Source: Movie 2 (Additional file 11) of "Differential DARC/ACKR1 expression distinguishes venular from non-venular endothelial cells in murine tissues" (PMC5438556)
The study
The authors made a monoclonal antibody against mouse DARC and use it to map where DARC is found on the endothelium of mouse tissues, in fixed tissue, in cell suspensions and in living animals.

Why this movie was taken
It is an intravital epifluorescence recording of surgically exposed cremaster muscle in an anaesthetised mouse (10× water-immersion objective, stroboscopic illumination). The mouse was irradiated and given DARC–/– bone marrow, so its red blood cells lack DARC but its endothelium does not. Bone marrow neutrophils labelled with calcein, Alexa Fluor 488 anti-DARC antibody and FITC-dextran (fills the lumen of all perfused microvessels) were injected. All three dyes are green-emitting; the view is a single greyscale panel, so brightness alone does not separate them. The movie opens with a title card; a label and clock are printed at lower left (last frame: "00:05 FITC-dextran"). The clock may restart between segments. No scale bar is seen in the frames supplied.

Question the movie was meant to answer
Which microvessels does the anti-DARC antibody label, and how do the injected leukocytes behave in labelled and unlabelled vessels?

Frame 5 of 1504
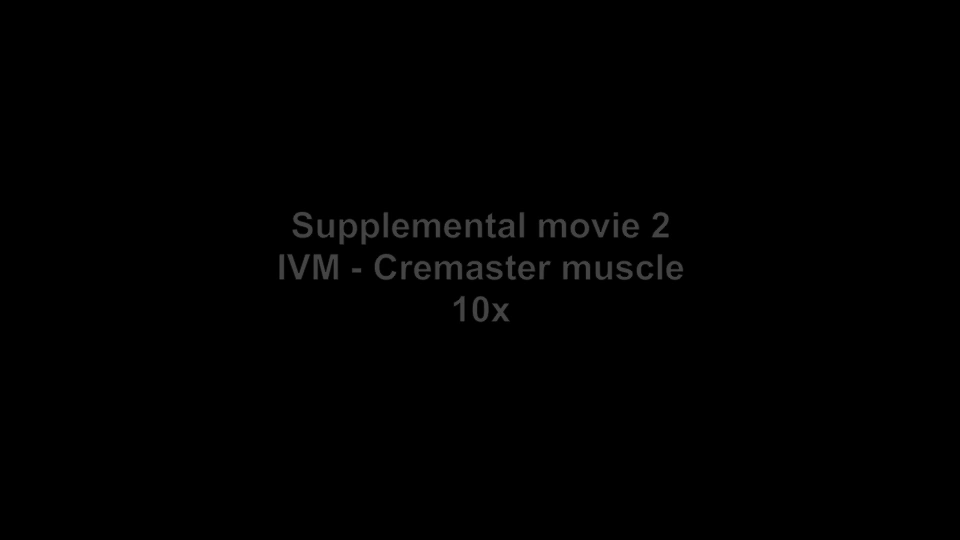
The cremaster is a thin sheet of striated muscle fed by arterioles that branch into capillaries running among the fibres, which drain into postcapillary and collecting venules. Endothelial cells line all of these segments but differ between them. In other work, venular endothelium carries most of the P-selectin that captures leukocytes, and surgical exposure alone is enough to bring it to the surface, so neutrophils roll in venules and mostly rush through arterioles. DARC, an atypical receptor that binds many inflammatory chemokines without classical G-protein signalling, has also been reported mainly on venules, where it is thought to carry chemokines across the endothelium and help neutrophils emigrate.

Because red cells from the DARC–/– marrow lack the receptor, they cannot soak up the antibody, so circulating anti-DARC should bind only receptor exposed on the luminal endothelial surface. Calcein-loaded neutrophils will then test whether labelled segments are the ones that support rolling, while FITC-dextran will reveal every perfused vessel, including those the antibody left unlabelled.

This frame is only the title card, naming intravital microscopy of cremaster at 10×. No vessel, antibody signal or neutrophil is visible, so the state of flow, labelling and adhesion cannot yet be judged.

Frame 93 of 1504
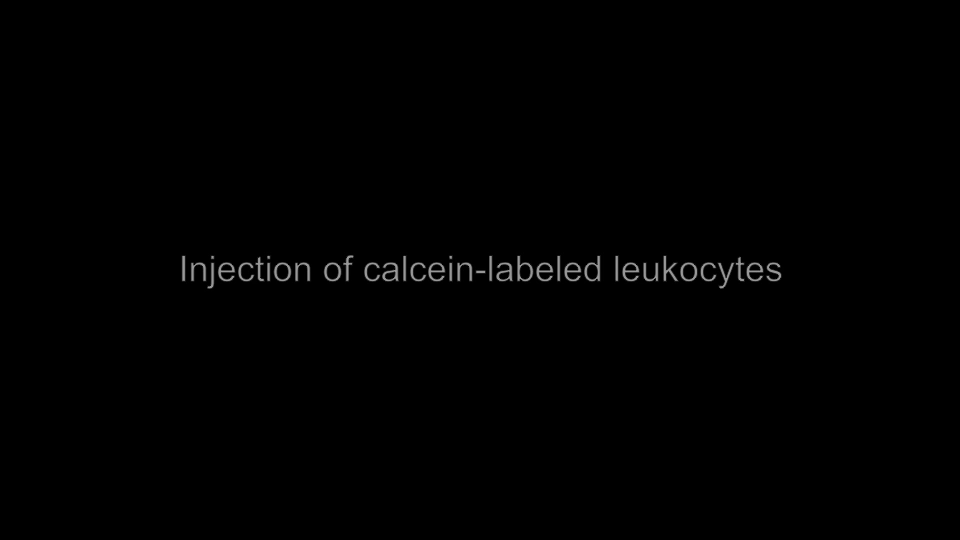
The movie now announces the injection of calcein-labelled leukocytes, but no tissue has appeared yet, so nothing can be said about flow, rolling or DARC labelling.

The injected neutrophils were probably loaded with the acetoxymethyl ester of calcein. In living cells, esterases cleave this ester and an intact membrane keeps the product inside, so each fluorescent cell should be one that was alive when loaded. If the leukocytes come before the antibody and dextran, as this card suggests, the first moving bright bodies can be read as neutrophils despite the shared emission.

Their speed will then help to identify the vessels. Cells carried freely by the blood should streak past, while cells held by short-lived selectin bonds should travel much more slowly along the wall, as is known for venules in exposed cremaster. That would mark the rolling segments before the antibody shows where DARC is exposed.

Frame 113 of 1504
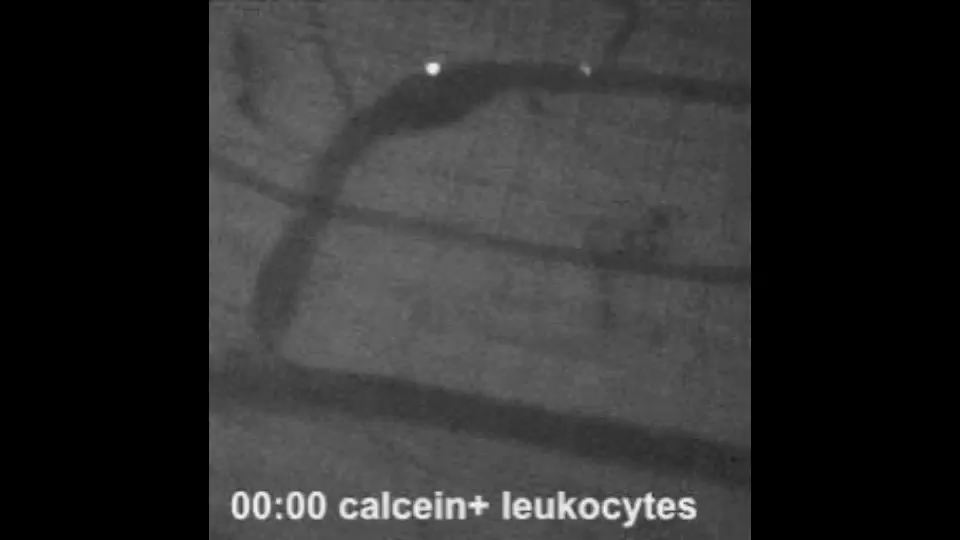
The first neutrophils in view are interacting with the wall of a curved, uneven-calibre vessel that is probably a venule. One bright calcein-loaded cell holds its place on the outer wall of the bend while the muscle shifts as a whole, so it is arrested or nearly so. A fainter calcein-positive body starts beside the mouth of a small side branch and creeps along the same wall toward the bend. Measured against the vessel, that is slow rolling, probably on P-selectin bonds that form and break under flow. Its direction suggests blood draining through the bend toward the larger vessel below.

Vessels look dark because red cells probably absorb light that the surrounding muscle would otherwise return. The straight, narrow vessel crossing the bend may be an arteriole, and no cell is held there, but two cells are too few to compare segments. The clock reads 00:00, and nothing here reports DARC yet.

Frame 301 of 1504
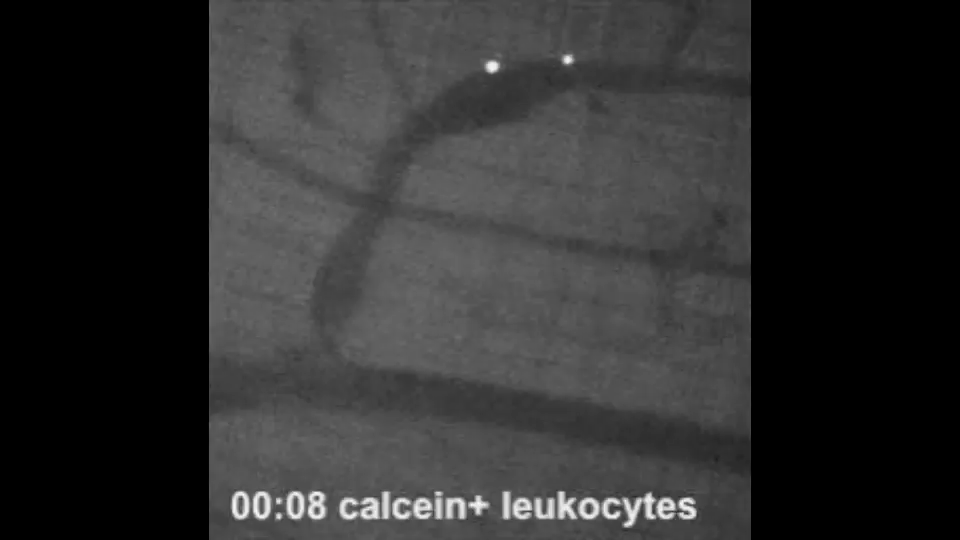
The two neutrophils are held to the venule wall in different ways, while others pass without binding. The brighter one stays within about a tenth of its own diameter, relative to the vessels, throughout the eight seconds on the clock, while the muscle slides and then settles, so it is arrested. Probably its β2 integrins have engaged ICAM-1, although eight seconds falls short of the roughly 30 seconds usually required to call adhesion firm.

The dimmer neutrophil rolls toward it in uneven steps, halving the gap. It advances quickly in the first second, almost stalls for about four, then moves on over the last few seconds. Such stop-and-go travel fits a few selectin bonds, whose chance formation and rupture under shear set the pace.

Free cells show how strong that braking is. Near four seconds a faint one, probably a single cell, crosses the bend along its inner side in less than a second and reaches the larger vessel, roughly fifty times faster than the roller, which makes the drainage direction clear. The narrow crossing vessel also carries neutrophils, near one and seven seconds, but each is gone by the next view and none is held. DARC is still unreported.

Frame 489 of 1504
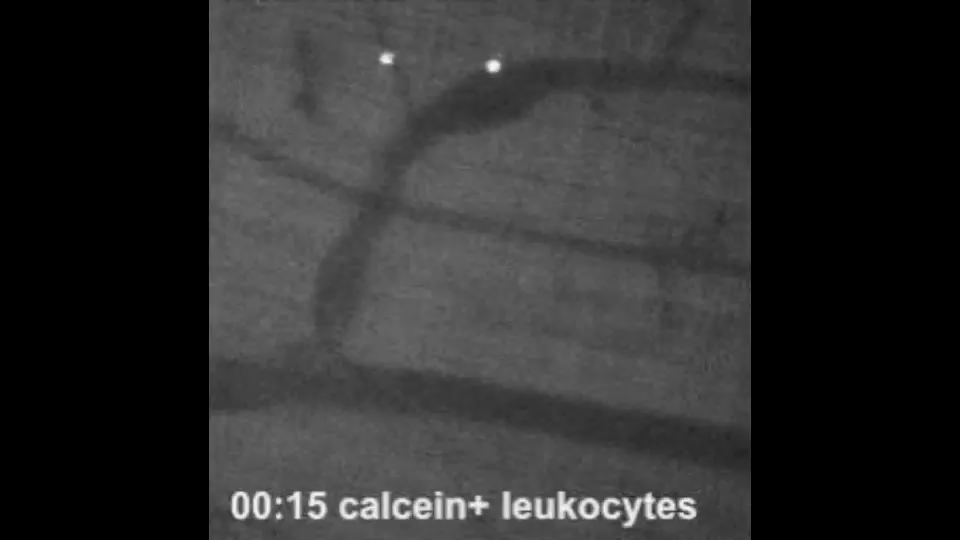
The venule keeps one neutrophil arrested while it goes on slowing others. The bright cell has now held its place on the outer wall through 15 seconds, still short of the usual 30-second criterion for firm adhesion. The second neutrophil keeps rolling toward it, dimmer but more evenly than before until about 14 seconds, suggesting that enough selectin bonds form to replace those that shear breaks. It then quickens severalfold, as if several bonds had failed together, and by 15 seconds it has reached the arrested cell and overlaps it, so the two can no longer be told apart.

A third neutrophil appears between 12 and 13 seconds in what seems to be a narrow tributary and moves slowly toward the bend. It could be rolling, or squeezing through a capillary not much wider than itself. Two small spots appear just once near the venule's outlet, possibly a freely carried cell caught by successive flashes.

The crossing vessel still holds none, although bodies flash through it near 8.5 and 14 seconds; successive views of the earlier one suggest a passage about a hundred times faster than the roller. Arrival is therefore not what is lacking there. DARC remains unreported.

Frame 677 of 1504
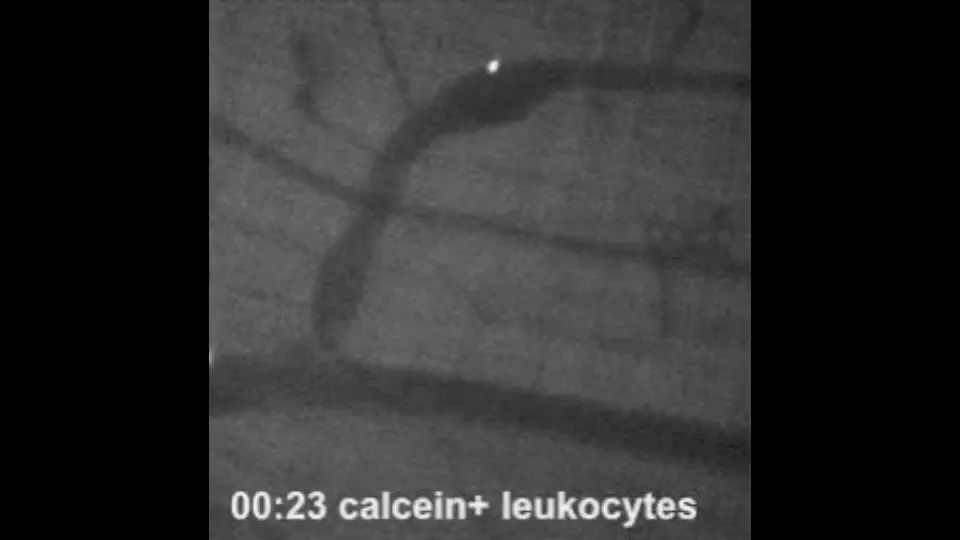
Neutrophils now leave the bulge and brake again farther down the venule. The second cell slides past the arrested one soon after 15 seconds and follows the outer wall about ten times faster than before, then nearly stalls for over a second just below the tributary's mouth. The arrested cell keeps its place, so rolling and arrest share one wall.

The third cell creeps down the narrow branch until about 18 seconds, reaches its mouth by 19, then rolls along the venule's outer wall several times faster. This supports a tight fit slowing it in the branch; in the wider venule, probably only selectin bonds hold it back. It too stalls just below the mouth, where shear or selectin density may favour binding. Near 21 seconds it blurs. Within the next view or so a neutrophil, probably the same one swept along and caught again, sits on the outer wall near the outlet for about a third of a second. A cell then shows against the larger vessel's near wall, just past the outlet, and lingers there for over half a second, so that vessel can slow neutrophils too.

The narrow crossing vessel shows another neutrophil, at 19 seconds and in only one view, consistent with free transport. DARC is still unreported.

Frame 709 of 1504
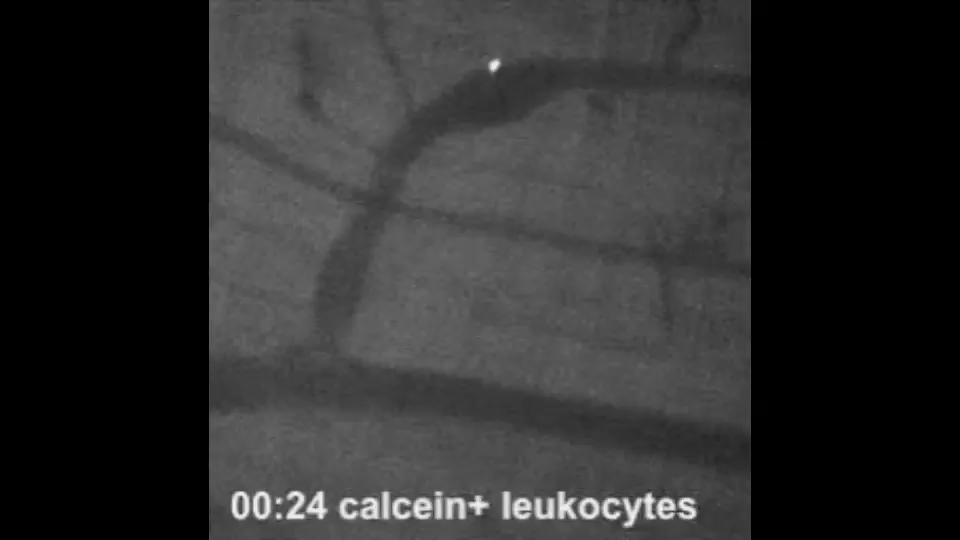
The larger vessel receiving the bend's outflow, probably a collecting venule, is carrying some neutrophils too fast to follow. One calcein-loaded cell shows late in second 23 upstream of the inlet, and a bright cell shows at the far wall beyond the inlet one view later, about an eighth of a second on. If they are the same cell, it moves several times faster than the free cells in the bend, as expected where tributaries add their flow.

The neutrophil that lingered at this vessel's near wall just past the outlet was last seen as second 23 began and is now gone, having let go or moved out of the field. This vessel therefore shows both behaviours, rapid transit and a cell held at the wall, whereas the narrow crossing vessel has shown only rapid transit. Brief appearances alone do not identify an arteriole, but the lack of any held cell fits one.

The arrested neutrophil keeps its place through 24 seconds, and no new cell is seen rolling in the bend. DARC is still unreported.

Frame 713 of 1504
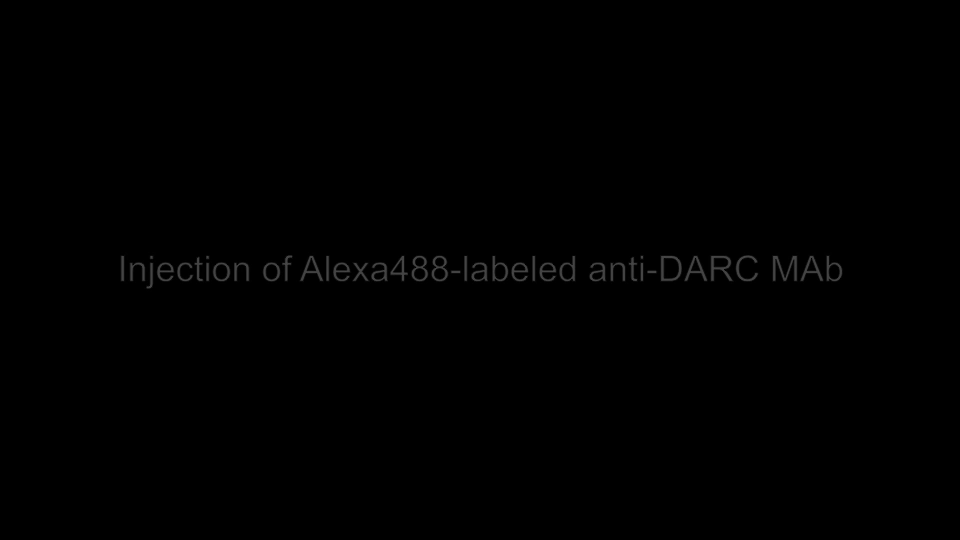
The movie now announces the injection of Alexa 488 anti-DARC, and no tissue is in view, so receptor labelling still cannot be judged. The order of the cards supports reading the earlier bright bodies as calcein-loaded neutrophils, since they appeared before this antibody was announced. The arrested neutrophil was last seen in place at 24 seconds, so firm adhesion by the usual 30-second criterion remains unproven.

The vessels seen before the antibody, all darker than the muscle, provide the baseline. An antibody this large should stay mostly in plasma at first, so unbound antibody could faintly brighten every perfused lumen. Antibody held by endothelial DARC should instead build up on particular vessel walls and outline their edges. If the bend and its larger outlet brighten while the narrow crossing vessel stays dark, that would fit venular DARC, but only later filling by FITC-dextran could show that a dark vessel was perfused rather than simply unreached.

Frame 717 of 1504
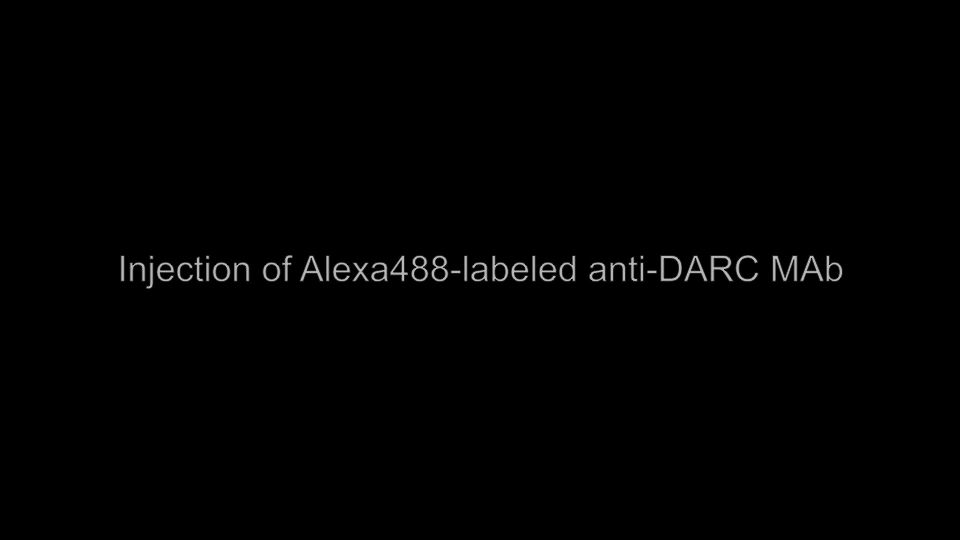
No vessel or neutrophil is in view while the anti-DARC announcement stays up, so the system shows no change, and neither receptor labelling nor the fate of the arrested neutrophil can be judged.

The card also hides how long the antibody circulates before the tissue returns. If the venule walls are already bright in the first view, that would show antibody had collected there, but not how fast it bound. Seeing the walls brighten gradually would instead let us watch binding in progress, as flow delivers antibody to receptor on the endothelial surface. The neutrophils offer a separate check: rolling probably depends on selectins rather than DARC, so antibody on the receptor should not by itself stop cells from rolling in the bend.

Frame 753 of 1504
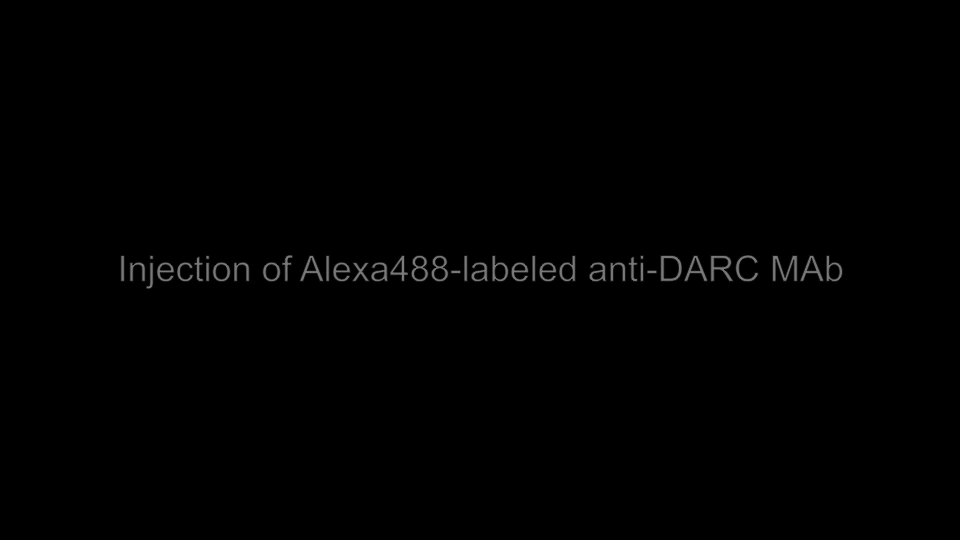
The muscle stays out of view while the anti-DARC announcement fades, so neither the endothelium nor any neutrophil shows a change, and antibody binding remains untested.

One alternative is worth settling before tissue returns. Brightness on a vessel wall could come from DARC recognition, but also from the antibody's Fc portion caught by Fc receptors, or from protein trapped at leaky spots in surgically irritated venules. Receptor binding should probably give an even outline along a vessel, since neighbouring endothelial cells of one segment tend to share their surface proteins. Leakage should instead blur outward into the muscle, and Fc capture by leukocytes should appear as separate bodies, which could be mistaken here for calcein-loaded neutrophils because the dyes share their emission. The pattern along the wall will therefore say more than brightness alone, although this view cannot replace a control antibody.

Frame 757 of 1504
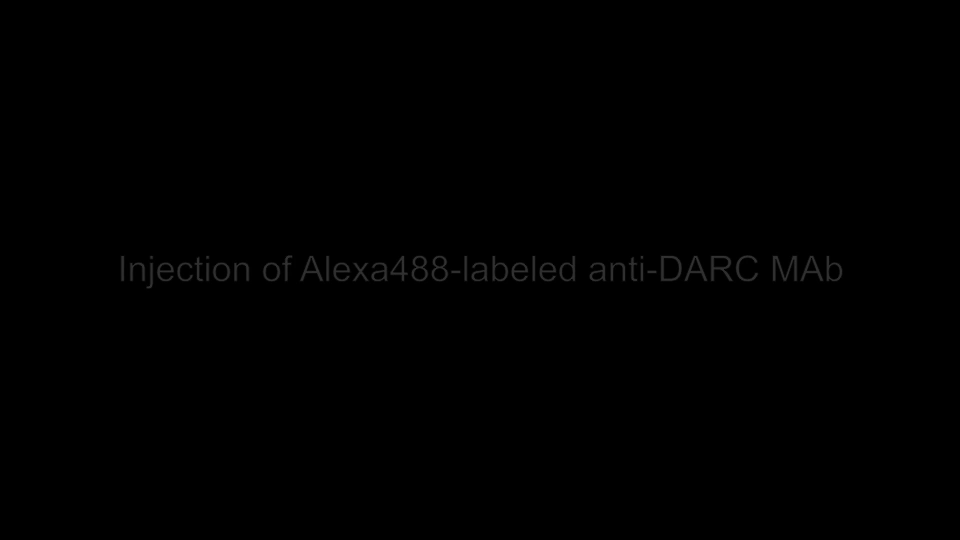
No endothelium or neutrophil has come back into view: the announcement is only fading further, so antibody binding to DARC and the fate of the arrested neutrophil remain unknown.

My expectation of an even outline along labelled vessels needs one refinement. In other work on cremaster venules, DARC is concentrated where endothelial cells meet, so bound antibody may be patchy at the scale of single cells. At 10× those junctions would probably merge into a continuous wall signal, and a sharp change where one vessel joins another would say more about segment differences than fine texture within a vessel.

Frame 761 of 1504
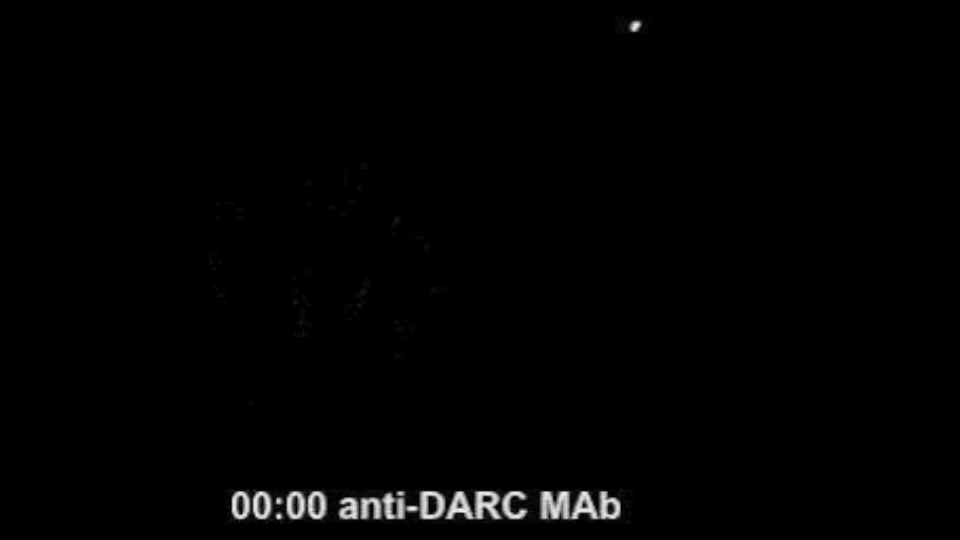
A neutrophil is the only thing clearly in view as the recording returns, so anti-DARC binding cannot be judged yet. The clock has restarted at 00:00 under the anti-DARC label, and the muscle is nearly black while the label and one compact body are bright. That probably means the picture is still fading in, since fading cards have opened every segment; it does not mean that endothelium is unlabelled or that antibody has not arrived.

The body is most likely calcein-loaded, since it is cell-like and far brighter than anything around it. It lies well away from the outer wall of the bend where the arrested cell sat, nearer the side branch that feeds the bend's upstream arm, so it is probably a different neutrophil. Whether it is moving cannot be told from one view.

Faint patches elsewhere barely rise above the dark and trace no continuous wall. They could be early antibody or weak background light from the muscle, and only the fully visible tissue can separate these.

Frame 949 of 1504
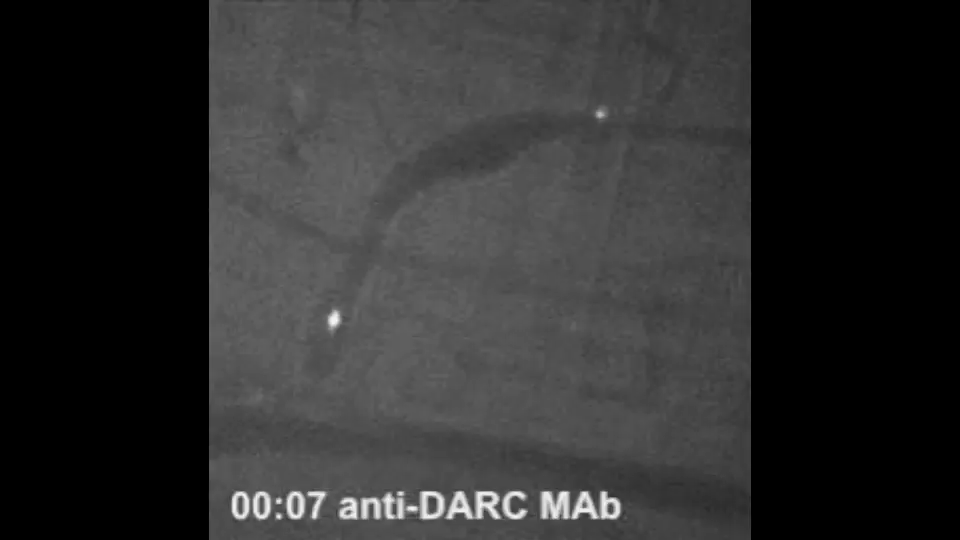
The endothelium of the venule already carries an anti-DARC outline. When the first second of views is averaged, thin bright lines run along both sides of the bend's lower limb and fainter ones along its bulge; none was there before antibody, and the narrow crossing vessel has none. They do not strengthen over seven seconds, so most binding probably happened during the unrecorded gap. Paired, sharp lines on one vessel type fit DARC better than leakage, but without a control antibody Fc capture is not excluded.

The wall still catches neutrophils. One cell enters from the upstream side branch and sweeps through the bend within the first second. A brighter one crosses the bulge near 5.5 seconds just as fast, then loses about nine-tenths of its speed within about a quarter of a second near the tributary mouth and rolls on toward the outlet: a capture, probably by selectins. A third works slowly down the side branch, joins the venule near six seconds and follows its outer wall at roughly half that cell's pace.

The neutrophil arrested earlier is gone, so its attachment ended, or it left focus, during the gap. Lumens stay dark but less so than before, perhaps from unbound antibody in plasma or a focus change.

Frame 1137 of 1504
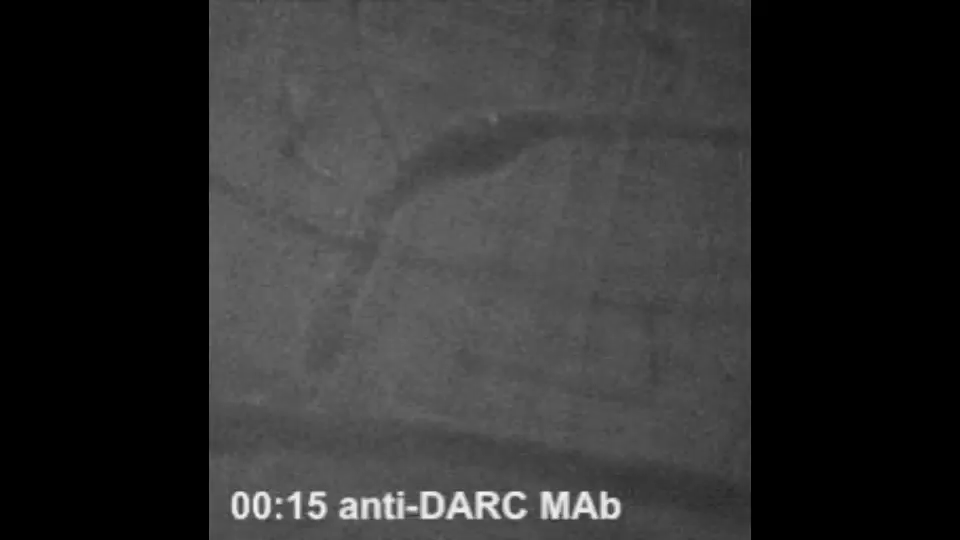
The remaining neutrophil keeps rolling along the venule's outer wall, but slows markedly. It hesitates for about half a second, then covers roughly two-fifths of its eight-second path by the end of the first second or so; its pace at 11 to 15 seconds is only about a quarter of that initial pace. The slowdown comes where the venule widens into its bulge, so wall shear probably falls and selectin bonds last longer between ruptures. Early integrin engagement could also contribute, but the cell keeps creeping forward, so this is slow rolling rather than arrest. It dims after 10 seconds, perhaps rolling to another depth or bleaching; its slow movement argues against detachment. The brighter neutrophil near the outlet is gone after about eight seconds, probably carried into the larger vessel.

The narrow crossing vessel passes at least four neutrophils between 9 and 14 seconds, each too fast to stay for more than a view or two, and holds none.

The anti-DARC outline on both sides of the lower limb persists without growing, and the crossing vessel still lacks one. The vessel whose wall is labelled is thus the one where neutrophils roll, but nothing here tests whether DARC itself slows them.

